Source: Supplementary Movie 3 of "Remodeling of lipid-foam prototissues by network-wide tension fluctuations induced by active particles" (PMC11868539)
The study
The authors build a synthetic tissue mimic, a millimetre-wide "lipid foam" in water made of many aqueous compartments, roughly 20-50 µm across, separated by lipid bilayers. They study its structure and mechanics, and what happens when bacteria are enclosed in the compartments.

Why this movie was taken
It belongs to the part on enclosing bacteria. Live Bacillus subtilis (strain NCIB 3610 carrying a YFP reporter under an rpsD-based promoter) were loaded in growth medium into droplets on a microfluidic chip, and the droplets were then centrifuged from oil into buffer to form the foam. Green: bacteria. Red: compartment boundaries, labelled with a rhodamine lipid dye; the points where three boundaries meet are called vertices. The number of bacteria per compartment is not controlled. Single panel, confocal microscopy, 20x objective. The methods give 1 frame per second for 10 min for time-lapses in general; the timing of this 500-frame file is not stated separately. No clock or scale bar is visible.

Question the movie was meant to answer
What is the state of the bacteria after enclosure, and how do they and the compartment boundaries behave over time?

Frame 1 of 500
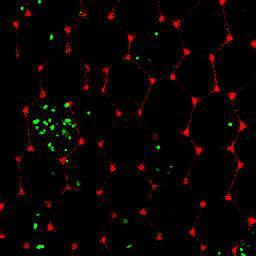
The system is a tissue-like foam in which live *Bacillus subtilis* occupy aqueous compartments filled with growth medium. Where two compartments meet, their lipid monolayers pair into a bilayer. The rhodamine lipid concentrates at the vertices, probably because residual oil and excess lipid collect there, while the thin bilayers between them appear only as faint, broken lines. Adhesion and tension along these bilayers should hold the polygonal packing. NCIB 3610 is a flagellated, motile strain, and *rpsD* encodes a ribosomal protein, so YFP marks cells that have been making ribosomes. As the protein persists, brightness alone does not prove that a cell is alive now. The movie tests whether enclosed bacteria still move, and whether they disturb or cross the bilayers.

At the start, the foam is intact and the bacteria are very unevenly distributed. Many compartments show none in this optical plane and several hold one or a few, but one contains roughly two dozen and another, at the field's edge, is also crowded. Random loading explains the sparse ones; the crowded ones may reflect clumps or growth after loading. In the fullest compartment, cells are spread through the interior, a few lie beside vertices, and its outline is not obviously distorted. Motility cannot be judged from one frame.

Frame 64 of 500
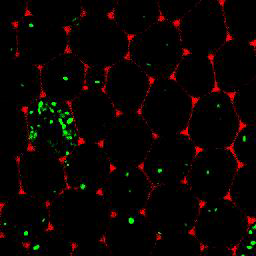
The enclosed *B. subtilis* keep moving, but as a random walk and not as visible swimming, while the bilayer network around them holds still. Followed frame to frame, single cells shift by about one twenty-fifth of a compartment width (roughly 1-2 µm if compartments are 20-50 µm). Successive steps are unrelated in direction, and cells in the crowd spread at a similar rate. In other work *B. subtilis* swims at about 16-24 µm/s (PMC9069135), which would carry a cell across a large part of a compartment between frames a second apart. Brownian motion, or only weak propulsion, fits better; bulk flow is unlikely, because neighbours move independently.

In the crowded compartment free cells thin out from the middle, spread back and now lie mostly along the walls. One dim group beside a side wall stays in place from the first frames and brightens, probably a clump coming into focus. In sparse compartments cells drift in and out of the focal plane.

The vertices and the crowded compartment's outline hold. A small signal sits just outside that compartment's lower vertex from frame 1, so cells on both sides of this corner need not mean crossing.

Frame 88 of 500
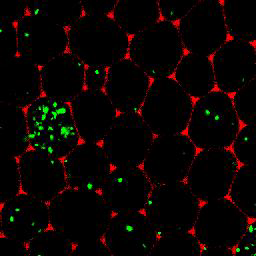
The enclosed *B. subtilis* now show at least two mobility states: freely wandering cells and a held or sluggish fraction. In the crowded compartment, cells refill the centre that had been nearly empty, while a dense clump beside one side wall keeps its place throughout. It is probably a clump of chained or mutually attached cells, or cells adhering to the bilayer. Elsewhere, a spot stays lodged at a vertex low in the field, perhaps caught by the lipid-rich pocket. The brightest cell low in the field wanders a short way within its compartment's interior and turns as it goes, so it is not stuck: it may be a non-motile cell or small clump.

Wandering cells still enter and leave the focal plane. The large compartment alternates between one and two bright cells, so this is not evidence of division. In the compartment next to the crowded one, a cell appears mid-interior and later disappears, which suggests vertical movement rather than crossing. Faint signal straddles the crowded compartment's wall now, but no cell can be followed through. The vertices and packing hold.

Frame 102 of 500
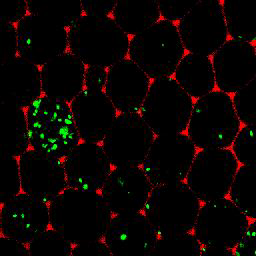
The free *B. subtilis* keep reshuffling in small random steps, while the held fraction stays where it was. In the crowded compartment, the clump beside the side wall stays put as bright groups around it change within a few frames. One near the upper wall breaks up or leaves, and another gathers in the opposite upper corner, perhaps a brief encounter rather than adhesion.

The brightest cell, low in the field, wanders by about a fifth of its compartment's width, reversing on the way and turning between lengthwise and oblique. It is not anchored, and a path like this suits passive diffusion better than swimming. Below the crowded compartment, a second cell approaches a bright one and lingers beside it, so this pair did not arise by division. Next door, a compact cell blurs and dims almost in place, probably by leaving focus.

At a mid-field vertex a cell stays close by for most of the interval, and signal now flanks both sides; with the original spot still present, a second cell is likelier than crossing. The vertices and packing do not visibly change.

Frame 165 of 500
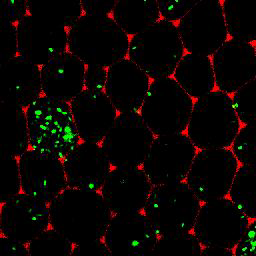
The *B. subtilis* keep moving, and vertical traffic within compartments now looks important. In the compartment above the crowded one, a cell appears early and remains in view, while the one below goes from no interior cells to two. One rod there lies crosswise and later lengthwise, showing that cells turn. Entry from above or below the focal plane is the simplest source. The compartment at the field's lower corner fills with dense groups, more plausibly by cells moving into focus than by division within about a minute (assumed).

In the crowded compartment, the side-wall clump dims and brightens again at the same place while free cells rearrange around it. Dimming and recovery in place fit a cohesive clump shifting in depth, with passing cells joining its outline, better than a site that empties and refills.

At the lower vertex signal comes and goes on both faces. The outer face has carried a small signal since the start, so separate cells explain this more simply than crossing. The bilayer network still holds.

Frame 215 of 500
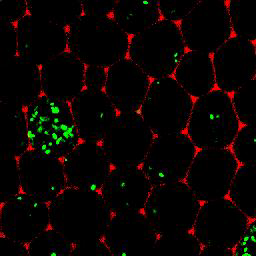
The bilayer network, quiet until now, rearranges suddenly near the upper-right edge of the field. Between frames 212 and 213 one vertex there jumps by nearly a tenth of a compartment width, its neighbours shift by smaller amounts that fade with distance, and the rest of the foam stays still. No visible compartment exchanges neighbours or bursts. A snap like this is how a foam releases stored tension, so a neighbour exchange or a ruptured bilayer just outside the field is a likely cause. No crowd of bacteria is visible beside it, so bacterial pushing is unlikely.

The *B. subtilis* keep reshuffling by small steps, and the crowded compartment keeps its bacteria within an unruptured outline. Its side-wall clump stays dense and in place; late on, cells spread beside it, but the core remains, which suits a cohesive aggregate. Beneath it, a bright cell dims and returns repeatedly almost in place, probably bobbing through focus. The bright cell low in the field wanders to the field's edge, so it is not anchored.

Around the crowded compartment's lower vertex, cells appear on the outer side, briefly two, then only a small spot remains. No passage through the bilayer can be followed.

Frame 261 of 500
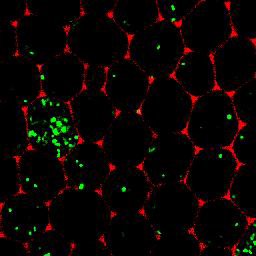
The foam completes its sudden adjustment and is quiet again: the displaced upper-right vertices creep a little further for about five frames and then hold, as expected once tension has rebalanced.

The *B. subtilis* aggregate beside the side wall loosens in outline and shifts a short way into the interior but remains recognisable right of centre. Free cells meanwhile collect in the lower half of the compartment, leaving the upper part thinner, so the aggregate is not glued to the wall. Chance, settling or a local oxygen or nutrient gradient could explain the uneven spread.

Several compartments that looked empty now show cells, so "empty" describes only this optical plane. Below the crowded compartment, an elongated signal is followed by two nearby spots that then move together. They may be an already-divided doublet or two single cells; new division is unlikely in under a minute (assumed).

The bright cell that had been bobbing in place touches a vertex for several frames, then moves off along the wall by about a quarter of its compartment's width, so it is not anchored. Cells now line up inside the crowded compartment's lower vertex while the outer spot has gone, but no crossing is visible.

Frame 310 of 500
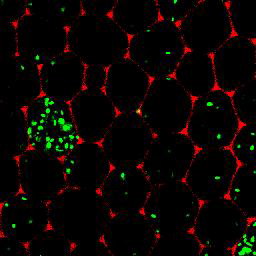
The *B. subtilis* in the crowded compartment stay divided into a cohesive group and free cells. The dense clump right of centre tightens again and holds together for nearly the whole interval, creeping only slightly toward the nearby side wall while the surrounding cells change arrangement from frame to frame. That persistence fits a chained or mutually attached aggregate better than chance encounters. Its cells are not resolved individually.

Below, the bright cell travels slowly along the wall toward the crowded compartment's lower vertex, and smaller cells come and go near it. In the adjacent compartment, a pair drops to one cell and then almost none, probably by leaving focus.

At the mid-field vertex the faint lodged signal roughly doubles in brightness, so a cell is probably settling into the lipid-rich pocket or into focus. A second cell lingers beside it for roughly 25 frames, then drifts off while the lodged signal stays, supporting two separate sources. Cells appear on both sides of the crowded compartment's lower vertex without a traceable crossing, and the foam's packing holds.

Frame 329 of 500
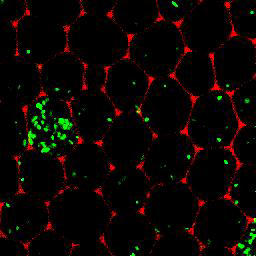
The *B. subtilis* in the crowded compartment remain split between a cohesive group and free cells. The clump right of centre stays recognisable and nearly in place, strengthening the case for an aggregate, while the free cells redistribute until the upper side farthest from the outer-left wall is thin and cells file along that wall and the lower-left vertex. That shift may be chance or temporary accumulation at the wall. Dim signal also lies just outside the wall there, from the neighbouring compartment.

The neighbour across the clump-side wall, nearly empty for the last several dozen frames, now shows a bright cell and fainter ones. Early spots lie just outside the shared wall, but no cell is seen passing through, so entry from another focal depth remains simpler than crossing.

Contacts with walls and vertices look reversible: in the large compartment a bright cell lingers under the upper vertex for several frames, then moves off. The bright cell below the crowded compartment stays by the wall until late, then dims and leaves it, probably exiting focus. The signal lodged at the mid-field vertex persists, and the foam's packing is unchanged.

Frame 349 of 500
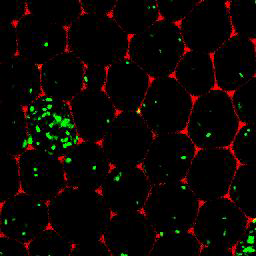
The *B. subtilis* in the crowded compartment keep the same two-state behaviour. The clump right of centre stays in place while its edge loosens and re-forms, so it probably has a cohesive core that free cells join or brush past. Around it, free cells fill the sparse upper interior, then gather more toward the vertex below the clump. Cells also persist at the opposite lower vertex, with signal on both faces of the wall throughout. Two cells, one held on each side of the lipid-rich corner, explain this most simply, although a tilted bilayer may make one group appear to straddle it; no passage is visible.

In the compartment below, two well-separated cells come close together within about three frames, so this pair arose by encounter, not division. Next to it, a cell lingers just outside the shared vertex, but none can be followed through. The mid-field lodged signal persists, and vertices and outlines do not visibly move, so the moving cells still do not remodel the foam.

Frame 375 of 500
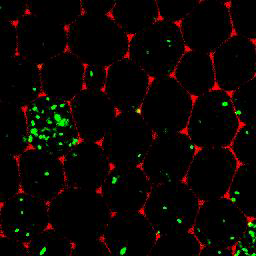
A mid-field compartment that had shown no interior cells now gains one, and its entry can be followed. From about frame 361 *B. subtilis* signal sits at its lower vertex, then for some eight frames a rod or pair lies along the wall just above it. From frame 373 one cell moves off into the interior while a small signal stays at the corner. The signal lies on the inner face of the wall all along, with no partner on the outer face, so a cell arriving from another depth and lingering at the corner fits better than crossing.

In the crowded compartment the two-lobed aggregate right of centre keeps its place and rough shape while its neighbours rearrange, including a file of cells that forms near its upper end and then breaks up.

Inside the wall of a compartment farther down, a bright rod or doublet barely travels but turns from oblique to nearly crosswise and back. It is probably non-swimming, turning by Brownian motion or loosely tethered. In the clump's neighbour, probably one cell wanders downward before leaving view.

The close pair below the crowd gives way to a single cell in focus. The mid-field lodged signal enlarges and shrinks again, probably as another cell visits. Vertices and packing hold.

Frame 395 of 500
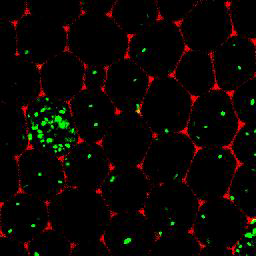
The *B. subtilis* aggregate right of centre in the crowded compartment stays cohesive while free cells rearrange around it; late in the interval, some collect just inside the lower vertex. Outside that vertex, a bright cell appears early, before this gathering, and stays for most of the interval before dimming. Its timing argues against it having come from that group, and it may be held briefly in the corner.

The neighbour across the clump-side wall goes from no visible cells to two. The first clear signal appears away from the shared wall, which favours drift in from another depth over crossing. The large compartment also goes from one or two obvious cells to several, too quickly for division (assuming one-second frames).

The bright rod or doublet farther down keeps reorienting with little travel, and another large bright one at the foot of the field also turns while shifting slightly, consistent with passive tumbling. The mid-field lodged signal gains an adjacent cell again. The bilayer network holds.

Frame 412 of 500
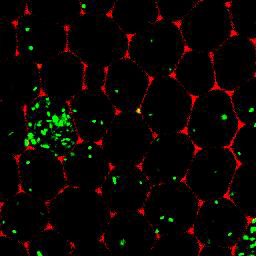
The *B. subtilis* aggregate right of centre in the crowded compartment keeps its place while free cells repeatedly rearrange around it. They first concentrate near the lower side, then build up at the lower-left vertex. There a dim signal that already lay just outside the wall brightens within about three frames, near frame 403, and becomes a bright oval that stays on the outer face, beside another cell held on the inner face. A neighbour's cell coming into focus fits this best; a crossing is not seen.

Just outside the lower vertex, what looks like one cell moves from below the corner partway along the outer face of the lower-right wall, then lingers there. It stays on the neighbour's side, which argues against crossing and suggests a slow cell sliding along the bilayer.

The large compartment drops from several cells to one bright, slowly wandering cell plus a faint spot, supporting focal traffic as the source of its earlier rise. The bright rod or doublet farther down again turns nearly in place. The mid-field vertex loses its visitor but keeps the lodged signal. The bilayer network does not visibly move.

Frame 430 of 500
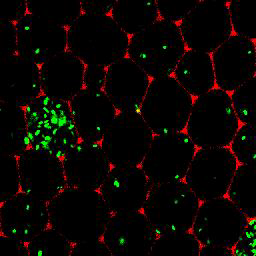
The *B. subtilis* in the crowded compartment remain in two mobility states. The aggregate right of centre holds its place with a changing edge, while free cells go from thinly filling the upper-left interior to spreading through it. A pair of signals stays at the lower-left corner throughout as their neighbours come and go: a bright oval on the outer face of the wall and a cell on the inner face. Both are probably held by the lipid-rich vertex from opposite sides.

A bright cell briefly overlies the lower-right wall, and cells then appear just outside it. None can be followed through, and that neighbour already held cells.

Elsewhere, a compartment near the top of the foam gains a mid-interior cell, favouring entry from another depth. The large compartment's bright cell fades, and a signal reappears beside its right-hand wall, so a wandering cell probably left and re-entered focus. The bright rod or doublet farther down turns with little travel. At the mid-field vertex, another cell joins the lodged one late. The bilayer network holds.

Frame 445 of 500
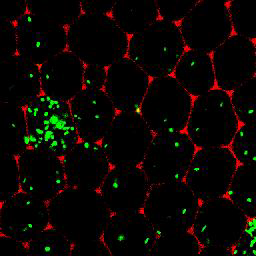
The *B. subtilis* keep trading between depths within their compartments, and several of these have visibly filled. The compartment above the crowded one, almost empty in this plane at first, gains a faint cell just inside its left-hand wall, which brightens and moves about. A neighbour's cell stays visible across that wall at the same time, so these are two cells and not one crossing. The compartment below the crowd gains cells within several frames, too fast for division (assuming one-second frames) and consistent with drift into focus.

A mid-field compartment shows a cell beside its left-hand vertex from about frame 432. A neighbour's cell sits on the other side of that vertex in the same frames, so again two cells, not one crossing, account for the flanking signal.

In the crowded compartment, the aggregate right of centre persists. Free cells briefly line up in an arc near the lower-left vertex, then scatter within a few frames, while the signals held at that corner stay, supporting lodging there alongside passing traffic.

The bright rod or doublet farther down barely travels, and the mid-field lodged signal loses and regains a visitor. The bilayer network holds.

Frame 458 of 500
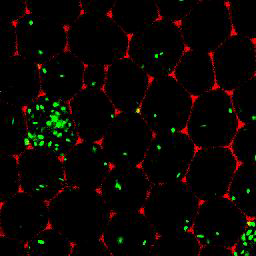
The two *B. subtilis* crowds now differ in cohesion. The two-lobed aggregate right of centre in the first crowded compartment keeps its place, while its free cells thin from the middle and gather again along the lower-left side, where the corner-held signals persist. In the crowded compartment at the field's lower corner, merged masses loosen into separately visible rods, so those were probably chance crowding or overlap in depth, not a cohesive clump.

The neighbour across the clump-side wall loses its interior cells from view. One cell then lingers beside that compartment's far vertex, another slow stay at a lipid-rich corner.

In the mid-field compartment, the cell that had been beside its left-hand vertex hovers there for about ten more frames, at times close to the faint wall, then moves into the interior in the last few frames. It was already on this side, so its appearance in the interior is release from a corner, not a crossing.

The bright rod or doublet farther down barely travels, and the bilayer network holds.

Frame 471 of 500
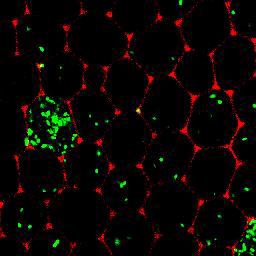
The *B. subtilis* held near vertices can come free again. In the compartment below and to the right of the first crowd, one cell stays under a vertex and another stays beside the next vertex for most of the interval. In the last few frames both drift a short way into the interior, so the lipid-rich corners probably retain these cells only loosely. By contrast, the signals held at the first crowd's lower-left corner and the mid-field lodged signal persist.

The neighbour across the clump-side wall loses its vertex cell, then gains three interior cells. A spot appears just outside the shared wall early on, but no passage is seen. The compartment near the lower-left of the field and the large compartment also gain cells within a few frames, again pointing to movement between depths.

The aggregate right of centre persists while its edge and the surrounding free cells rearrange. The bright rods farther down keep turning with little travel, and the bilayer network holds.

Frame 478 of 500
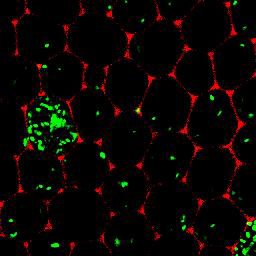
The two *B. subtilis* cells that had lingered near vertices below and to the right of the first crowd come together. Over about five frames they drift toward each other along the same wall, touch end to end, then stay as one compact bright signal. This slow convergence is the reverse of division. They may have stuck together or simply overlap in depth.

In the crowded compartment, the aggregate right of centre keeps its place but loses its side lobe and looks more compact, so cells at its edge probably join and leave while the core coheres. Free cells re-gather just inside the lower-right vertex, and the signals held at the opposite corner persist, the outer one still overlapping the wall.

The compartment below goes from two cells to about one, then several, again consistent with movement through focus. In the compartment above, the cell overlying a vertex ends just beside it, supporting loose retention. The bright rods farther down turn with little travel, and the bilayer network holds.

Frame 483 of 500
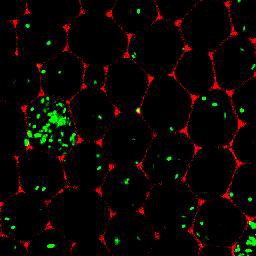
The two *B. subtilis* cells that met near the vertices below and to the right of the first crowd come apart again. Their compact signal becomes two-lobed over about three frames, then resolves into two separate spots, still near the same wall. I would therefore drop the idea that they stuck together: this was a brief contact or overlap in depth. Seen alone, the last step would look like division, but both cells were already there.

In the crowded compartment, the aggregate right of centre keeps its core while its edge spreads again. The space beneath it clears, then refills with free cells within about three frames, and the corner-held signals persist. Across the clump-side wall, one cell dims and brightens with little net travel, probably bobbing through focus.

Low in the field, cells now flank both sides of one wall, but none can be followed through it. The mid-field lodged signal and the bilayer network hold.

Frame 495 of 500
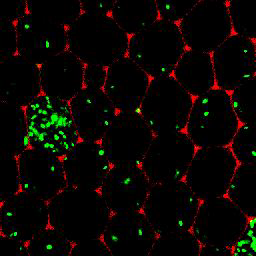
The two *B. subtilis* cells below and to the right of the first crowd repeat their encounter. They close in, the lower one dims until only one compact signal is clear, and by the end two spots sit apart again, one under the upper vertex and one beside the next. If these are the same pair, they keep returning to the lipid-rich corners, so retention there is loose but recurrent. A focus change, or a third cell, could also explain the gap in sight.

In the crowded compartment, the aggregate right of centre keeps its core while free cells regroup around it, from a lower-left knot to the upper left and then along the outer-left wall. The corner-held signals stay. A small signal appears just outside the lower vertex and lingers, but no cell is seen crossing.

Across the clump-side wall, one visible cell becomes about three within a few frames, again too fast for division (assuming one-second frames). The mid-field lodged signal persists, and the bilayer network holds.

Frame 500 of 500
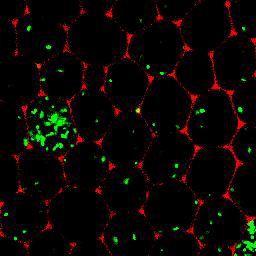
The *B. subtilis* end the movie still moving and the foam ends it intact, so the bilayers around the crowd have not visibly ruptured. The movement has stayed a random walk of small steps, which does not by itself show that the cells swim. In the crowded compartment, the aggregate right of centre keeps its core, while free cells pack into a dense knot near the lower-left side within about two frames, then loosen into short files. This suits brief crowding of moving cells better than stable attachment.

The brightest corner-held signal persists on the outer face of the wall, in the neighbour's compartment. A cell also nears the outer-left wall from outside, but the neighbour there already showed cells.

The compartment beside the field's corner crowd goes from almost no cells to several in about three frames. The first clear interior cells appear away from the shared wall, favouring entry from another depth over crossing; division would be too slow (assuming one-second frames). No bilayer crossing has been traceable, though one focal plane cannot exclude it.

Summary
The foam is a set of medium-filled aqueous compartments sealed by lipid bilayers, with rhodamine lipid concentrated at the vertices. *B. subtilis* inside it kept moving for all 500 frames (about 8 min if frames are 1 s apart, which is not confirmed). Free cells took small random steps, about one twenty-fifth of a compartment width per frame, in sparse compartments and in the crowd alike, and drifted in and out of focus. Slower states coexisted: a cohesive aggregate in the crowded compartment, dim from the first frames, then brighter and larger, which crept about a quarter of the compartment's width; rods that turned with little travel; and cells held at vertices. The foam was quiet except for one sudden event: between frames 212 and 213 an upper-right vertex jumped by nearly a tenth of a compartment width and settled within about five frames, without visible neighbour exchange. About twice as many cells were visible at the end as at the start.

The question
Partly answered. Enclosed bacteria remain mobile, but swimming is not shown. Mean squared displacement grows in proportion to time and successive steps are unrelated in direction. If compartments are 20-50 µm wide and frames 1 s apart, free cells spread at roughly 0.3-2 µm²/s; a passive 1-µm cell is expected to reach about 0.3 µm²/s, whereas *B. subtilis* swims at about 16-24 µm/s (PMC9069135). Brownian motion, perhaps with weak propulsion, explains most cells; a few fast swimmers could be missed. Movement therefore does not prove viability, although the authors loaded live cells. The boundaries stay intact, with no protrusions, whereas swimming *E. coli* can push tubes out of lipid vesicles and enclosed dead cells do not (PMC9407364). Crossing was not traceable: cells flank several walls, but the two interior arrivals that could be followed (frames 361-378 and 432-459) began on the inner face. Growth is unresolved, and no division could be followed.

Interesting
First, some cells cohere or dwell while others diffuse. The aggregate persists throughout, and signals stay at lipid-rich corners, notably the mid-field vertex (strong from about frame 290) and the outer face of the crowd's lower-left corner (from about 403). Retention is clear; the cause is not. Chaining, matrix, adhesion to lipid or residual oil, or corner geometry are possible. Test with chaining or matrix mutants, beads, non-flagellated cells and dwell times.

Second, the foam snaps and does not creep at frame 213, away from any visible crowd. A rearrangement or bilayer rupture outside the field is likely, bacterial forcing unlikely. Test with a wider field and a cell-free foam.

Third, visible cells double. Growth alone is unlikely in about 8 min, since *B. subtilis* typically needs some 20 min or more per doubling. Settling of non-swimming cells into the plane, upward movement toward oxygen, or focus drift are alternatives; boundary signal rises only in the first hundred frames, so focus change does not explain it all. Test with timed z-stacks, a division-blocked control, and killed and non-flagellated cells tracked at a known frame rate.

